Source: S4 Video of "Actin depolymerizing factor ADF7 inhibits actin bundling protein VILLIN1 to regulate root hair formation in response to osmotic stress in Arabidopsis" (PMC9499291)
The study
The authors compare Arabidopsis seedlings with altered levels of ADF7 (an actin-depolymerizing factor, known from earlier work to sever and depolymerize actin filaments in vitro and in pollen) and VLN1 (an actin-bundling protein). They look at root hairs, actin organisation, reactive oxygen species and osmotic stress.

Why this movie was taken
It belongs to a set following single actin filaments in living epidermal cells of the root apex (elongation zone). This one shows the T-DNA knock-out mutant adf7-2; a companion movie shows wild type (Col-0). Actin filaments are labelled with fABD2::GFP (green). Single panel, laser scanning confocal, 100x oil objective, 0.5 µm slice. The methods give one image every 3 s, but the file has only 8 frames, with printed times from 501 s to 552 s. The red dots are not explained in the text; they probably mark the filament being followed. The scale bar is probably 10 µm, as in the matching figure.

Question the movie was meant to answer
What happens to an individual actin filament over time in an adf7-2 root cell, and does it break?

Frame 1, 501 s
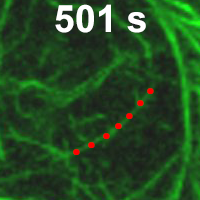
The cortical actin network of a root epidermal cell combines thick bundles, which serve as long-lived tracks for myosin-driven transport, with finer filaments that are continually rebuilt. In plant cells generally, fine filaments grow quickly at one end and are lost largely through severing, in which ADF/cofilin proteins bind older, ADP-loaded subunits and snap the filament. Bundlers such as VLN1 tie filaments together and tend to stabilise them. This cell lacks ADF7 but probably keeps other ADFs, so the test is whether a filament still breaks, and how often.

fABD2::GFP binds along the sides of F-actin, so its brightness roughly reports how many filaments lie together. Heavy bundles run along one flank of the cell, while thinner, curved strands and short pieces cross the cortex between them. The followed filament, marked by dots, is among the faint ones. It arcs through a sparse region from near a brighter strand toward the flanking bundle and shows no clear gap, although the dots hide short stretches. A slightly brighter stretch near its middle could be an overlap with a second filament, so it may not be single along its whole length. For now it appears intact, and one frame cannot show whether it is growing, shrinking or stable.

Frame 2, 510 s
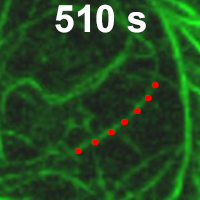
The followed filament survives this 9 s interval without a visible break, even though the network around it is being reshaped. Its signal runs from dot to dot along nearly the same arc. The marked length is about 6% longer, all of it at the end nearer the flanking bundle. As growth this would be only about 0.1 µm/s, far below the 1.6–1.8 µm/s reported for elongating filaments in Arabidopsis hypocotyl cells [PMC13280191]. Because that end is faint, the filament sliding, tilting into the optical slice or being traced differently explains the gain more easily than steady polymerisation. Its fABD2::GFP signal is about as strong as before, so there is no sign that another filament has joined it.

Elsewhere, the wavy strand above it has become smoother and more continuous, and the strand that met the filament's other end has lost its earlier form. Myosin-driven pulling, bundling or disassembly could cause such changes, whereas the flanking bundles barely move. The mutant's cortex is therefore not frozen. An intact filament fits reduced severing without ADF7, but 9 s is too short to show it.

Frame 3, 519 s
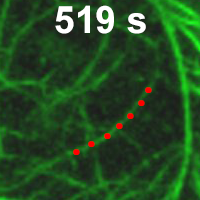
The followed filament is still unbroken 18 s after the first frame: fABD2::GFP signal bridges every visible space between the dots. The marked length has fallen back by about 6%, but this is not good evidence of depolymerisation, because faint signal continues past the last dot toward the flanking bundle. That also weakens the earlier suggestion of growth, since both changes probably reflect where a faint end was marked. The filament's far end now runs into a more continuous strand, so it may be part of a longer filament or overlap another.

The wavy strand above has changed far more. It has lost its curved loop, and its thick arm now appears as two dimmer, separated strands. Its filaments have probably splayed apart, perhaps pulled by myosin or streaming, although some may have left the optical slice. Remodelling by movement and unbundling therefore continues in this adf7-2 cell while the followed filament persists, consistent with infrequent severing but not proof of it.

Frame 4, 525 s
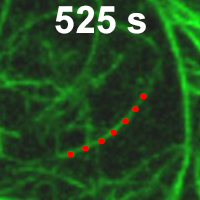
The followed filament remains unbroken after another 6 s, with fABD2::GFP still bridging the spaces between dots. Its marked length is unchanged within about 2%, so there is no net growth or shortening. Its signal, however, is nearly a fifth stronger, most of all along its middle, while the overall brightness of the surrounding network is unchanged. A second filament has perhaps zipped alongside it, although this filament alone could have come into better focus. If it is becoming a thin bundle, that too would protect it from breaking.

Both marked ends have shifted along the same arc, away from the flanking bundle. This could be myosin-driven sliding, but faint signal still lies beyond the upper dot, so the trace may simply have moved. At the lower end, the continuous strand seen at 519 s is no longer joined in the same way, which weakens the idea that the two were one long filament.

Above it, one of the splayed strands has lost its link to the brighter junction and become a short, beaded piece. Remaining ADFs may have severed it, but tension, unbundling or loss of focus could also open this gap. Breakage may therefore still occur in this adf7-2 cell, even while the followed filament persists.

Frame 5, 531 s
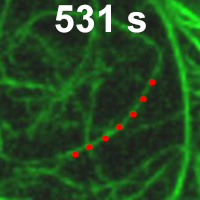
The followed filament is still unbroken 30 s after the first frame, with fABD2::GFP bridging every space between dots. Its marked length rises by about 13%, all at the end nearer the flanking bundle. Polymerisation could contribute, but faint signal already lay beyond that end at 525 s. Now it is more continuous and curves into the arc overhead, so a longer filament, or two overlapping ones, may simply have come into better focus. Its brighter middle stretch still suggests local overlap or bundling.

The beaded piece has lost its slanting arm, while its thicker end now connects to a strand descending to the followed filament. This weakens the earlier severing reading: the piece was perhaps regrouped by myosin pulling or bundling, although its arm may have disassembled or left the slice. A faint strand also now extends from the flanking bundle toward the followed filament, either newly assembled or newly in focus. Neighbours therefore rearrange within 6 s while this filament persists, consistent with reduced severing, but comparison with wild type is needed.

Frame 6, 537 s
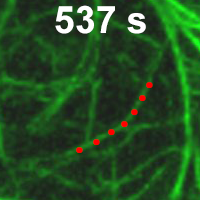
The followed filament is still unbroken after 36 s, but it now bends more sharply. Its arc tightens by about a quarter in radius, with the bend where the strand from the flanking bundle meets it. That strand has become brighter and forks there. It may be pulling on the filament. Equally, because it lines up with the filament's lower half, two filaments may join at this point, so the marked line need not be one filament throughout. Its marked length falls by about 9%, reversing most of the gain at 531 s, but signal continues past both end dots, so neither change is good evidence of polymerisation or depolymerisation.

The brighter middle stretch has faded to match its neighbours. A second filament that overlapped it has perhaps peeled away into the forked strand, though new assembly or a focus shift could look similar. The arc beyond its upper end is dimmer and more angular. The strand descending to the followed filament persists, but it no longer lines up with the strand on the other side, which now rises toward the fork instead.

Nearby, diffuse strands have gathered into a thicker bundle below the bright junction, probably through bundling or myosin pulling. Remodelling therefore continues around a filament that shows no severing.

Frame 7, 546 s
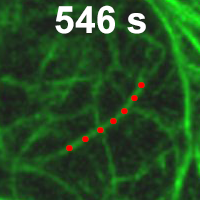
The followed filament stays unbroken 45 s after the first frame, and it has moved sideways almost as a unit. Its marked length is unchanged within about 1%, but its whole arc has shifted about 1.3 µm away from the flanking bundle, and the sharp bend seen at 537 s has relaxed. The flanking bundle stays in place, and so do the top of the descending strand and the junction below. This is therefore neither stage drift nor a shift of the whole cortex; the filament has moved relative to its neighbours. Myosin acting on it or on attached strands, or local streaming, could do this. The straighter shape could mean tension or simply release of the bend, and it shows no visible break either way. Its identity across this 9 s gap rests on its similar shape and the authors' marks.

Its attachments have changed too. The descending strand now continues across it to the junction below, and the strand from the flanking bundle meets it nearer its upper end. The overhead arc now lies beside its upper tip, favouring overlapping filaments over one long filament, though a break beyond the dots is possible.

The bundle that gathered at 537 s has dispersed, by unbundling, disassembly or leaving the slice. Movement and regrouping thus continue in adf7-2 without visible severing of this filament.

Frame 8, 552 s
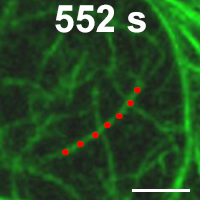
The followed filament ends the movie unbroken after 51 s, with fABD2::GFP still bridging every space between dots and its marked length nearly the same as at the start. Its sideways movement has mostly stopped, without recoil. The dots have shifted about 1 µm along the arc, away from the flanking bundle, but the brightness pattern along the filament has moved much less and signal continues past both ends, so retracing is likelier than myosin-driven sliding.

Above it, the wavy strand has reorganised into a slanting rod and a separate short piece, and the descending strand has lost its upper link. Severing by other ADFs could make such gaps, as could unbundling or movement out of the slice.

In Arabidopsis hypocotyl cells, single filaments last 15–20 s on average and break 0.008–0.014 times per µm per second [PMC13280191]. At that rate a stretch this long would break about 7–12 times in 51 s, so its persistence fits reduced severing without ADF7. However, the structure has become about 40% brighter since 501 s while its surroundings have not, so it may have become a thin bundle, which would also resist breakage. One example cannot give a rate without wild-type comparison.

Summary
The cortical actin network of this adf7-2 root cell combines persistent bundles with finer strands that are repeatedly rearranged. In plant cells generally, ADF/cofilins sever ageing filaments, bundlers such as VLN1 stabilise them, and myosins and streaming move them.

From 501 to 552 s, the followed filament shows no visible break, with fABD2::GFP signal bridging every space between dots. Its marked length, about 17 µm if the bar is 10 µm, varies but ends almost where it began. Signal often continues past the marks, so its true ends and any polymerisation or loss remain unresolved. It ends about 40% brighter than it began while its surroundings do not brighten, so filaments have perhaps been added alongside it.

Its neighbours change within seconds. The wavy strand splays by 519 s, a thick bundle gathers at 537 s and disperses by 546 s, and side strands gain, lose or shift contacts. The followed filament bends most sharply at 537 s, then moves sideways and straightens by 546 s without breaking. The main flanking bundle stays in place, so the cortex is mobile even though this filament persists.

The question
The movie answers this partly. The followed filament bends, shifts and straightens but does not visibly break in any of the eight frames; 501, 519, 531, 537 and 552 s show its continuity, and 546 s shows it unbroken after displacement. In the companion wild-type movie (S3), a filament about 22 µm long opens gaps at three places within 3 s (384–387 s), and the pieces drift apart. Here no comparable gap appears in 51 s. At the severing rate reported for hypocotyl cells (0.008–0.014 breaks/µm/s [PMC13280191]), about 7–12 breaks would be expected. This fits reduced severing without ADF7 but does not establish it, because each movie shows one filament chosen for tracking. This one may be, or become, a thin bundle, and dots hide parts of it. A break beyond the marks, or one rapidly repaired between frames 6–9 s apart, could be missed. Its origin and eventual loss are not seen. Filaments can still be lost in the mutant: in the other adf7-2 movie (S2), one shortens from about 6 to 2.5 µm in 24 s (roughly 0.15 µm/s), against roughly 0.35 µm/s for one wild-type example (S1). A severing rate needs many filaments of each genotype.

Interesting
1. The followed filament moves sideways by roughly 1.3 µm and loses its sharp bend between 537 and 546 s, while the flanking bundle and the junction below stay in place. Myosin acting on it or on attached strands may have moved it; local streaming could also have pushed it. I am confident of the movement but not its cause. Myosin mutants or inhibitors, with organelles imaged simultaneously, could test this.

2. The followed filament brightens while its surroundings do not, and its partners seem to change. The strand from the flanking bundle becomes clear at 537 s as the brighter middle fades, and by 546 s meets the filament nearer its upper end. Filaments may be zipping and unzipping along it, so bundling rather than reduced severing could explain its survival. Confidence is moderate for the brightening, low for the cause, because focus could contribute. Faster z-stacks with calibrated single-filament brightness, including in the adf7 vln1 double mutant, could test this.

3. Fine strands regroup within 6–9 s while the flanking bundle persists, suggesting that movement and bundling can remodel the cortex without frequent severing. Confidence is moderate for the contrast but low for the mechanism. Scoring breaks, bundling and displacement separately in both genotypes, with and without myosin inhibition, would test it.

